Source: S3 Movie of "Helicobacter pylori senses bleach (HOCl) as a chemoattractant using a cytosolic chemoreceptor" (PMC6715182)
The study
The authors test whether the cytosolic chemoreceptor TlpD of the stomach bacterium H. pylori responds to oxidants made during inflammation, including hypochlorous acid (HOCl, bleach), using purified proteins and films of live swimming bacteria.

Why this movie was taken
It is one of a set of swimming assays in which wild-type or mutant cells are given buffer or a chemical. Here wild-type strain G27 is in 1 mM HOCl in PBS, pH 7. Motile culture was mixed with an equal volume of double-strength treatment and imaged right away, so the chemical is uniform, with no point source and no pre-treatment period in the film. Single panel, transmitted light (the methods say brightfield), 20× objective, 37 °C, no fluorescent marker. The methods give 30 s videos at 25 frames per second; the file has about 305 distinct frames, so the interval here is uncertain and no clock is printed. Scale bar 100 µm (printed "100 uM").

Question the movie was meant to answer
How do wild-type H. pylori swim in uniform HOCl, and how often do they reverse direction?

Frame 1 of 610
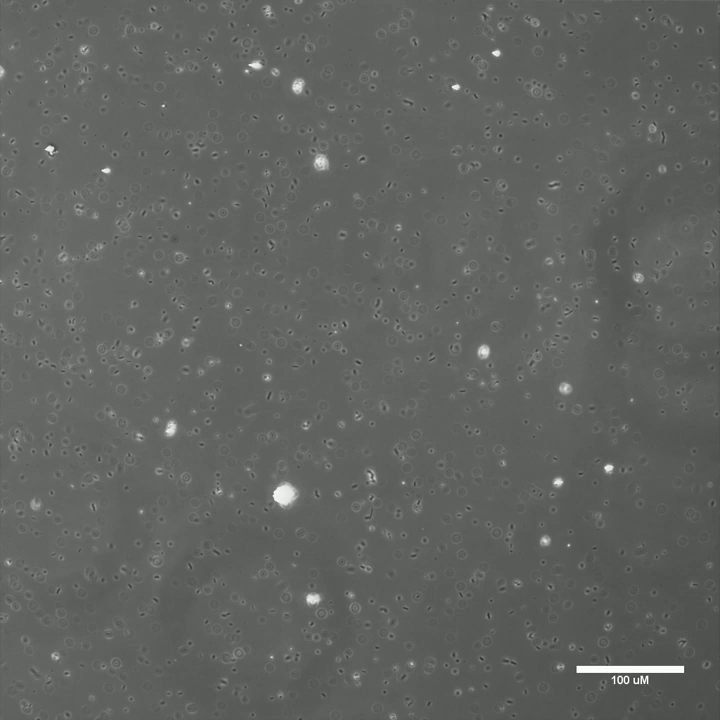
Helicobacter pylori swims with a tuft of sheathed flagella at one pole, driven by ion flow through rotary motors. From other work, counter-clockwise rotation pushes the cell forward and clockwise rotation backs it up. The kinase CheA phosphorylates CheY, and CheY-P promotes the reversal. The receptors TlpA, TlpB and TlpC sit in the membrane and TlpD in the cytosol, and all set CheA activity: attractants generally lower it and suppress reversals, while repellents raise it. TlpD carries a zinc-binding domain with a reactive cysteine, a plausible HOCl sensor.

Because the 1 mM HOCl is uniform, the cells have no gradient to follow, so reversal frequency is the readout of signalling. The film also tests whether the motors keep running in a strong oxidant that can damage proteins and energy supply.

At this moment many hundreds of cells are dispersed singly through the fluid. Those near focus are short dark rods, and those above or below blur into rings. Some lie in pairs, either dividing or touching. Most rods look intact, with no widespread lysis or clumping; the few large bright bodies are probably aggregates or debris. One frame cannot show who is swimming, and without a pre-treatment view, any HOCl effect needs the buffer control.

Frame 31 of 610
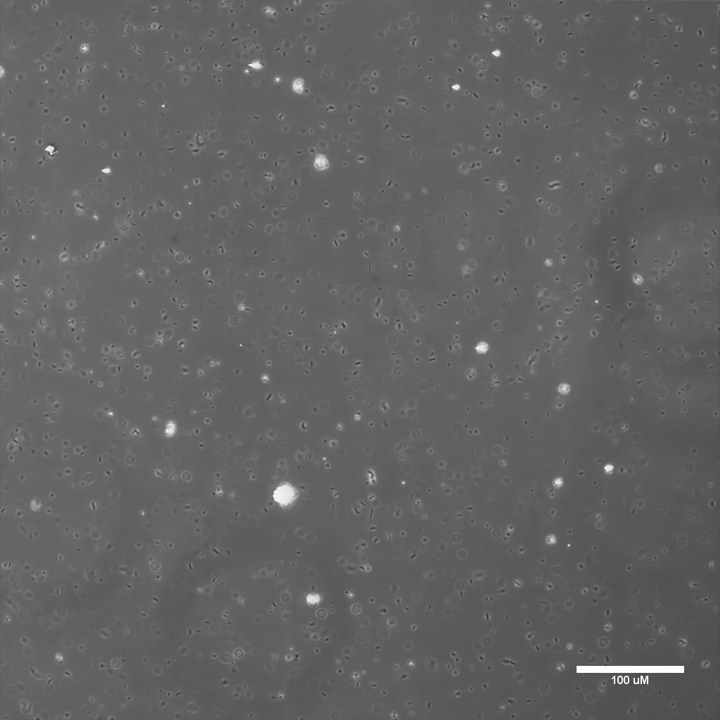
A minority of the wild-type cells swims vigorously in the HOCl, and some of these reverse, so their motors still have ion flow and still switch. About 20 cells at a time can be followed on continuous paths, among several hundred that hold their places. Typical speed is about 25 µm/s if the film lasts 30 s, close to the 25 µm/s used for the slower swimming mode of untreated *H. pylori* elsewhere [PMC7834020]. One cell above the body right of centre runs about 20 µm, stops and backs along the same line for about 17 µm around frame 21. At least five more turn back in this interval, so CheY-P is probably still reaching the motors.

The cells that hold place are probably stuck to the glass or non-motile; this film alone cannot say whether HOCl stopped them. Loose bodies move far less: the one right of centre turns and shifts about 4 µm, one at lower right drifts about 6 µm, and the largest stays fixed. Fewer faint cells are visible, but video compression could explain that, so it is not evidence of lysis.

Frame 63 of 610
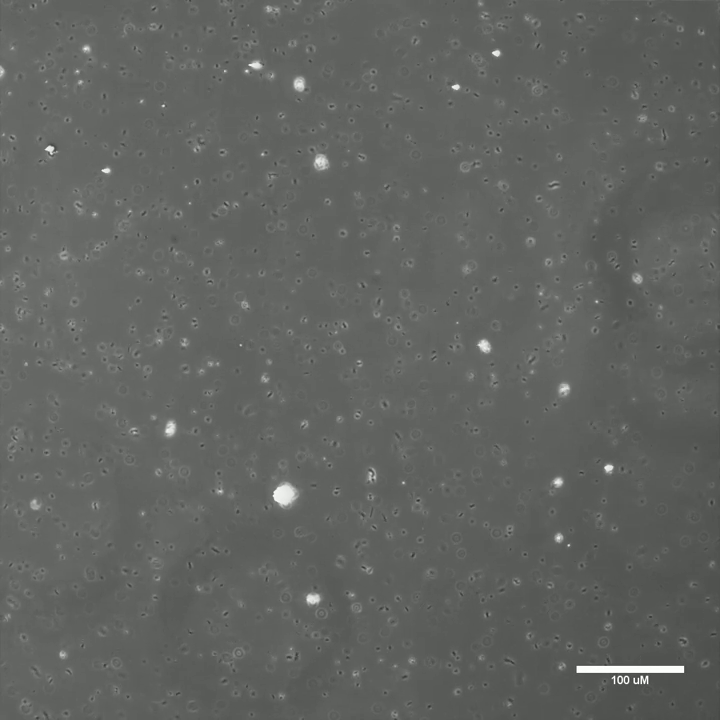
Swimming continues in a minority of cells, about 15 of which can be followed at a time. Just right of the largest body, one cell creeps left, hesitates near frame 53, then runs about 15 µm back to the right, a change of direction of the kind a motor switch would cause. Other clear turn-backs are rare here, but many runs leave focus too soon to show one. The paired rod in the upper right and the small cluster beside the largest body keep their position and angle.

The lower-right body creeps another 6 µm rightward, the one right of centre moves only about 2 µm, and the others hardly shift. Cells drifting passively nearby move less than the lower-right body and not in its direction, so a broad current does not explain it; an attached or colliding swimmer may push it. Swimmers cover tens of micrometres along separate paths, far beyond this drift.

There is no sign of a general halt or new clumping.

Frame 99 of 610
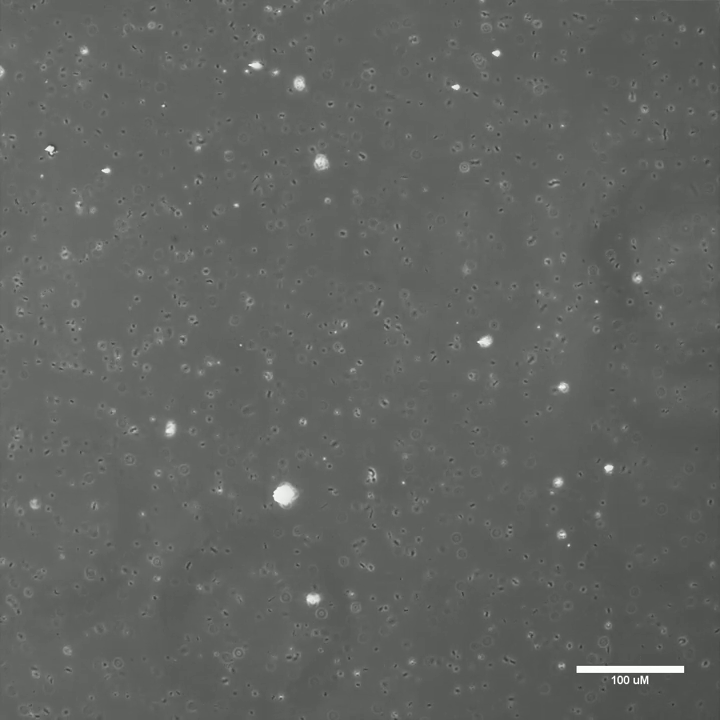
A wild-type cell just right of the largest body now shuttles back and forth, showing that its motors both run and switch in the HOCl. It swims right until about frame 72, backs about 15 µm left until about frame 82, then runs about 22 µm right again by frame 99, at roughly 20 µm/s if the film lasts 30 s. Two reversals in about half a second mean that CheY-P is probably still driving switches in this cell. Another cell above the centre swims in, stops at frame 87 and retreats along its own path.

The pair in the upper right hardly moves and the small cluster beside the largest body stays put, as most cells do. The loose bodies no longer share a direction: the one right of centre rises about 4 µm, the lower-right one moves up and right, and the largest stays fixed. Pushing by attached or colliding swimmers is plausible, though uneven flow could also do this. No new clumping or lysis is evident.

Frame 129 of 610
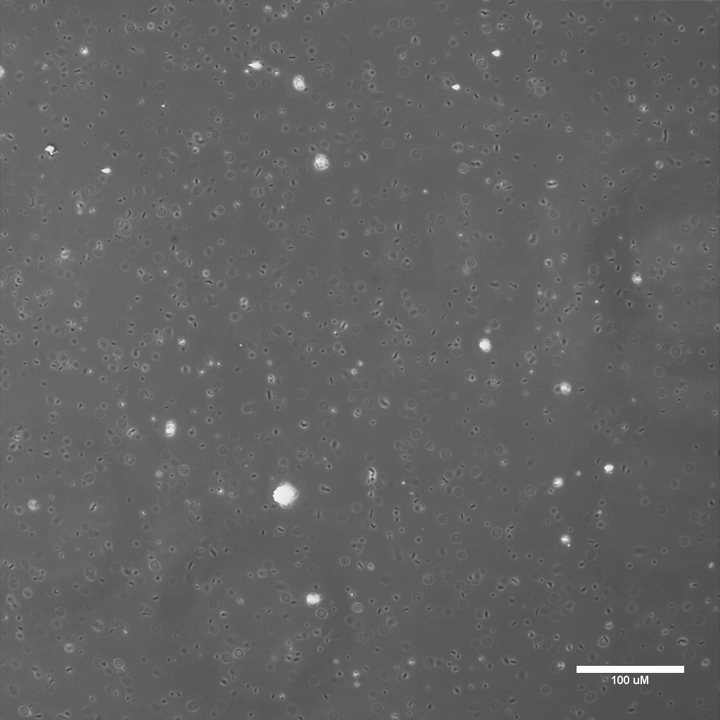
The shuttling wild-type cell beside the largest body meets a slow neighbour around frame 109, and the two then sit end to end, probably caught together or at the glass. Elsewhere about 16 cells at a time swim on continuous paths, at roughly 22 µm/s if the film lasts 30 s, so motors remain powered in the HOCl. Only a couple of possible reversals are seen and both are short, so the interval says little about switching. The small cluster near the largest body holds its position.

Many more faint ring-shaped cells become visible, almost all at once at the end. A population swimming out of focus would not do this so abruptly, so the video encoding has probably restored detail. Fading cells were therefore not lysing, and visible cell number cannot track survival.

The body right of centre turns and sinks back about 3 µm, and the lower-right body moves about 6 µm down and right. Such local motion fits pushing by swimmers, with uneven flow possible.

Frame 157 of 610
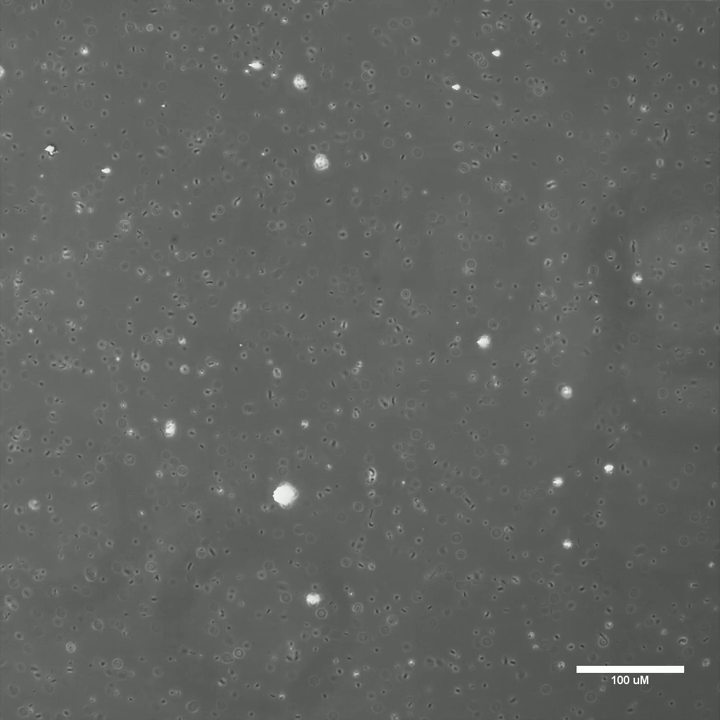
Wild-type cells remain motile in HOCl, with about 22 followed at a time and no sign of a stop. At least four turn back on themselves, including one near the left edge that runs about 40 µm, then backs about 9 µm at frame 145. Motor switching, as well as motor rotation, therefore persists. In untreated cells elsewhere, mean runs between reversals last only about 0.3 s [PMC7834020], so brief back-and-forth steps are expected, and the shortest may be missed. The paired rod in the upper right stays in place while tilting slightly, and the cluster near the largest body stays fixed.

The loose bodies again move independently. The one right of centre turns early and rises about 3 µm, two to its lower right sink by 3 to 5 µm and a body between those two does not move. A single shared current does not fit; uneven pushing by swimmers probably does, with local flow still possible. The faint rings thin out again after their abrupt return, which supports an encoding effect rather than lysis.

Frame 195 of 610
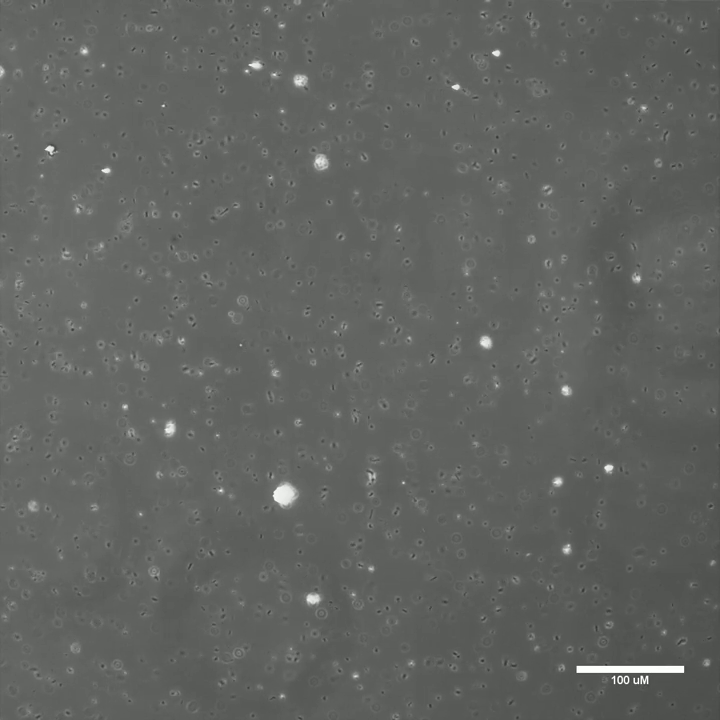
Reversals are now plain: about a dozen wild-type cells turn back in this interval, the most so far, so motor switching goes on in the HOCl. One cell swims about 19 µm, stops at frame 167 and backs away for about 30 µm, and a cell in the upper centre begins to shuttle within a few tens of micrometres. Only about 22 cells at a time can be followed swimming, while several hundred make little net headway, so swimmers are a minority. The others are probably stuck to glass or non-motile, or drifting passively; HOCl could have impaired some.

The pair in the upper right leaves its place, moving about 6 µm left and down as it turns steeper and ringed. It is therefore not fixed to the glass; its slow motion looks like drift with a height change rather than swimming.

The body right of centre turns visibly while hardly moving and one at lower right sinks about 5 µm. Thermal motion would turn a body about 10 µm wide only slightly, so an attached swimmer or local shear probably drives the turn.

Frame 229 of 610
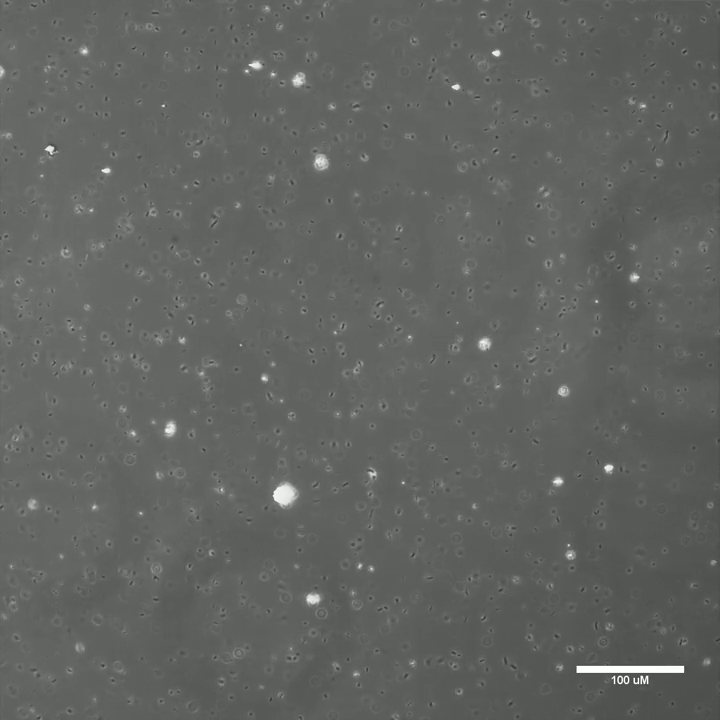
One wild-type cell in the upper centre keeps reversing in the HOCl, running back and forth over about 18 µm and turning at about frames 201, 213 and 223. That is roughly one turn every half second if the film lasts 30 s, so this cell's motors switch repeatedly, as CheY-P would make them. About 15 cells at a time can be followed swimming and at least seven reversals occur, while most cells hold place.

Slow creeping goes on around them. A small refractile cluster above the largest body moves left and slightly down by about 11 µm, four larger bodies barely shift, and the lower-right one moves about 7 µm right and down. Passive cells near it do not share that motion, so attached swimmers explain it better than a current. The upper-right pair drifts another 4 µm left and down.

Several bodies become granular or ringed as they turn or leave focus. Near the largest body, the small cluster stays anchored but changes outline, so a cell within it probably tilted or detached.

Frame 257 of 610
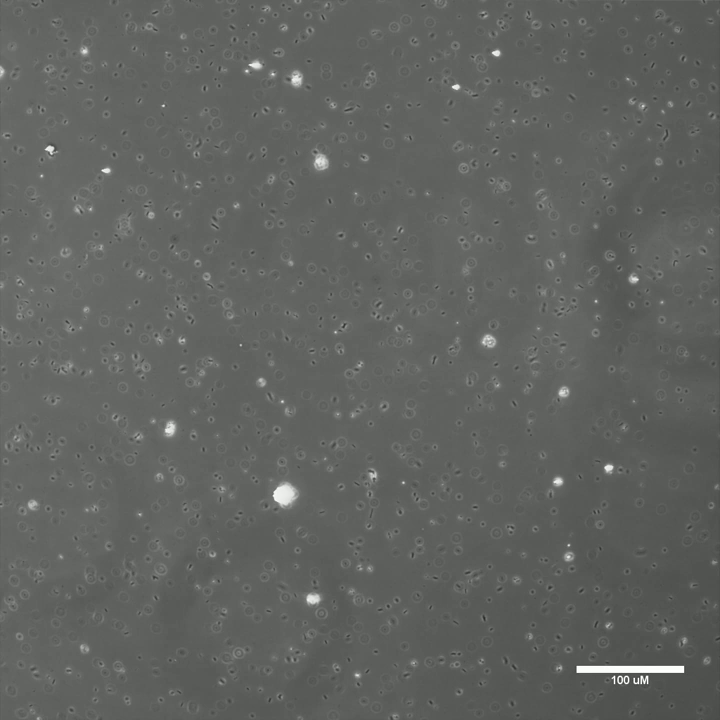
A swimming minority and a much larger slow or stationary fraction coexist in the HOCl. About 14 cells at a time can be followed swimming, and at least five reverse, among them the cell that has been shuttling in the upper centre and another close by near frame 247. Motor switching therefore continues.

At the end of the interval many faint ring-shaped cells return together, 128 frames after the last such return, so periodic encoding refresh explains it better than biology. Several rods and a few rings below the largest body keep their places through this refresh, so these cells really are held, probably on glass. The upper-right pair is not one of them: it moves about 6 µm down and left and blurs into stripes as it leaves focus, probably a non-swimming doublet drifting.

The body right of centre turns, becomes granular and moves about 5 µm right and up, while the largest stays fixed. This again suggests local pushing or shear rather than one current. Intact-looking cells remain abundant, without obvious new clumping.

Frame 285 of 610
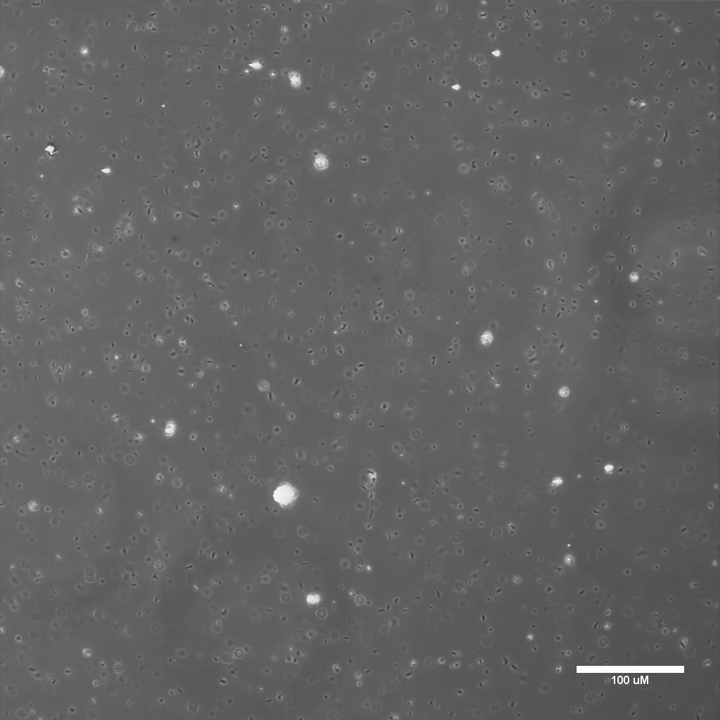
Wild-type cells keep swimming and reversing in the HOCl: about 25 can be followed at a time, and at least nine turn back. In the upper centre a cell makes several turns over about 10 µm, including near frames 267 and 275, too tight to show as net displacement. Most other cells hold place. HOCl produces no visible new halt, clumping or lysis. The faint rings thin out again after the last refresh, as they did before, so their loss does not report cell death.

The upper-right pair slides about 5 µm further down and left, still out of focus, so it is loose rather than attached.

The body right of centre turns from granular to compact early, then looks granular again by the end, moving only about 3 µm left and up. This recovery points to turning or a change in height, not oxidant-driven breakup. The lower-right body sinks only about 2 µm and the largest stays fixed. Uneven pushing by swimmers still fits best, with local flow possible.

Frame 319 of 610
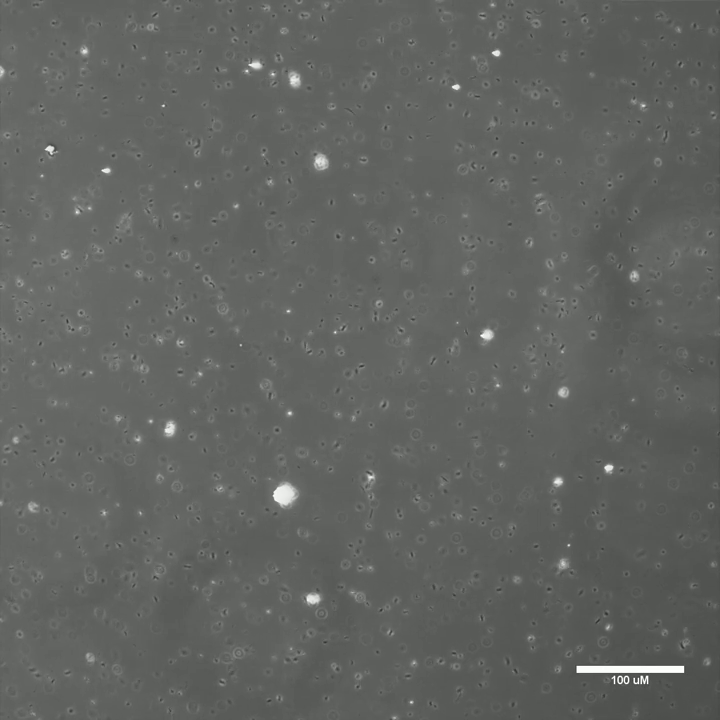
Wild-type cells continue to swim and reverse in the HOCl, with about 18 followed at a time and at least eight turn-backs. The upper-centre region still holds a cell making short back-and-forth steps, with one turn near frame 307, as repeated motor switching would produce. Most cells hold place, and the short chain of rods under the small cluster keeps its position and angle, as attached cells would. The upper-right pair pauses in its drift and stays out of focus. Some rods look doubled or drawn out; a fast cell blurred between samples or encoding residue can look like this, so they should not be counted as dividing cells.

The body right of centre ends only about 2 µm higher, turning from granular to compact midway. One at lower right goes from granular to compact and back while creeping about 7 µm left and down. The reversible change in a second body supports turning or height shifts over oxidant breakup, and the differing directions again favour local pushing or uneven flow.

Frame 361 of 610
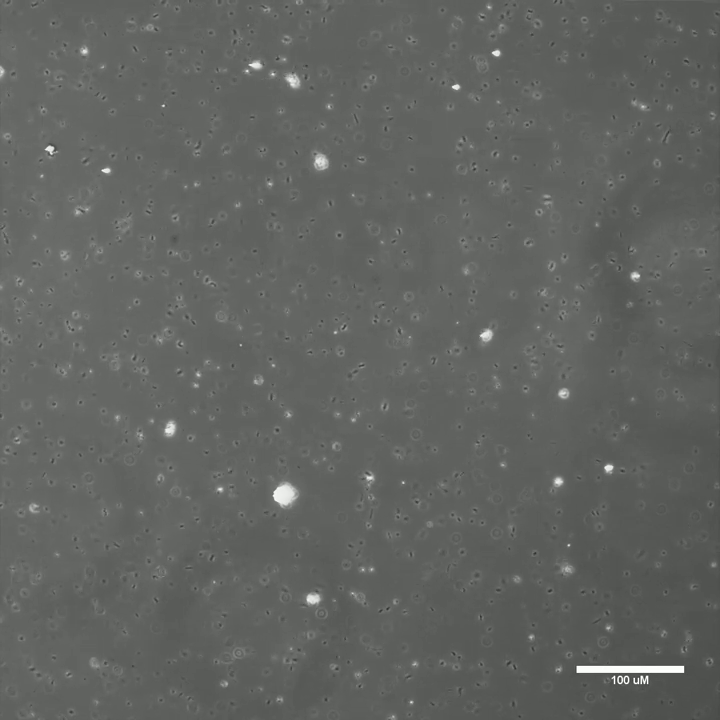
Wild-type cells still swim in the HOCl, about 12 of them followed at a time, and at least three reverse. One near the upper right runs about 26 µm, stops at frame 343 and backs up about 7 µm. Exposure so far brings no visible new halt or lysis. One reason cells may tolerate nominally 1 mM HOCl is chemical: HOCl reacts within moments with thiols and amines, so carried-over culture medium and the cells themselves probably turn much of it into milder chloramines. The film cannot measure what remains.

The upper-right pair returns about 5 µm to the right and comes back into focus, so its earlier fading was a height change, not lysis. The chain below the small cluster stays put.

The lower-right body moves about 6 µm right and down and turns granular again, while the body right of centre turns granular without travelling. These differing motions again fit local pushing or uneven flow.

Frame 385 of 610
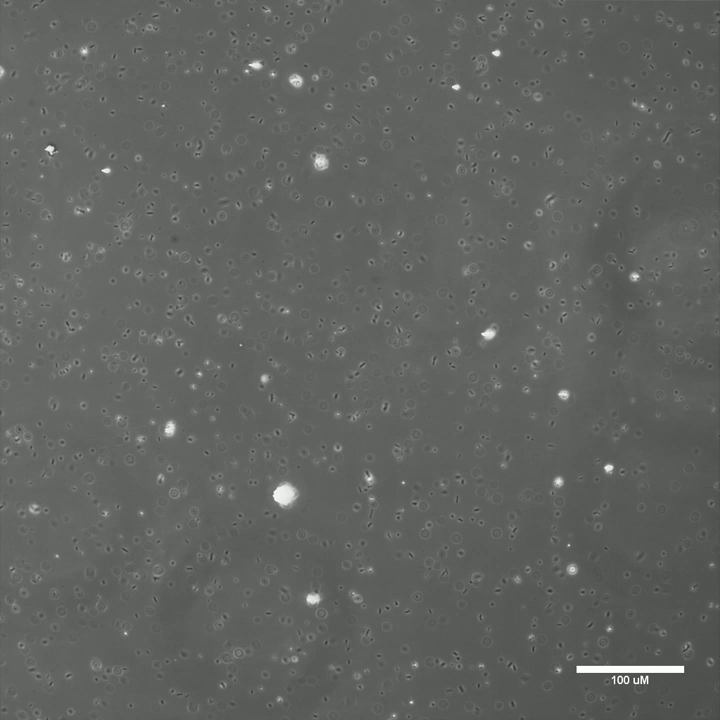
The wild-type population still combines a swimming minority, about 13 followed at a time, with many held cells. Two short turn-backs are seen, so switching has probably not stopped, though the interval is brief. Faint rings return together at the end, again 128 frames after the last return, which makes periodic video refresh nearly certain and means their loss was never death. The chain below the small cluster and several rings near the largest body keep their places through this refresh, so these cells are held, probably on glass. The upper-right pair is not: it creeps about 3 µm right and swings from nearly level to steeply tilted, as a loose doublet would.

Three loose bodies, near the top, right of centre and at lower right, each move only about 2 to 4 µm rightward while others stay fixed. Passive cells across the field shift slightly downward instead, so a shared rightward current is not supported. The lower-right body goes from granular to ringed, probably by changing height.

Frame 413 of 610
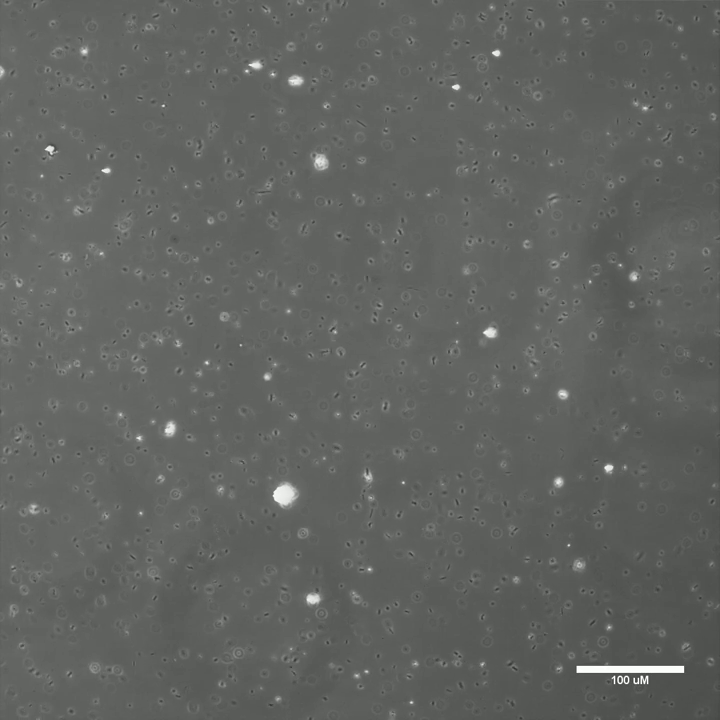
Wild-type cells go on swimming and reversing in the HOCl, about 16 followed at a time with at least four turn-backs. A long rod below and left of the round body at upper centre swims about 25 µm rightward by frame 405, pauses against a small group of cells, then starts to back away by frame 413. Some drawn-out rods are therefore real swimmers. There is no visible halt or break-up of cells. The chain below the small cluster stays put and a rod in the cluster above it swings upright, while the upper-right pair drifts about 3 µm right. Faint rings thin out again after the refresh, as expected.

The lower-right body creeps steadily about 8 µm right and up, going from ringed to granular. Thermal motion would move a body this size by less than a micrometre over a few seconds, so something drives it. Passive cells around it do not move that way, so a broad current is unlikely and attached swimmers are more plausible. The body right of centre turns early and then largely settles.

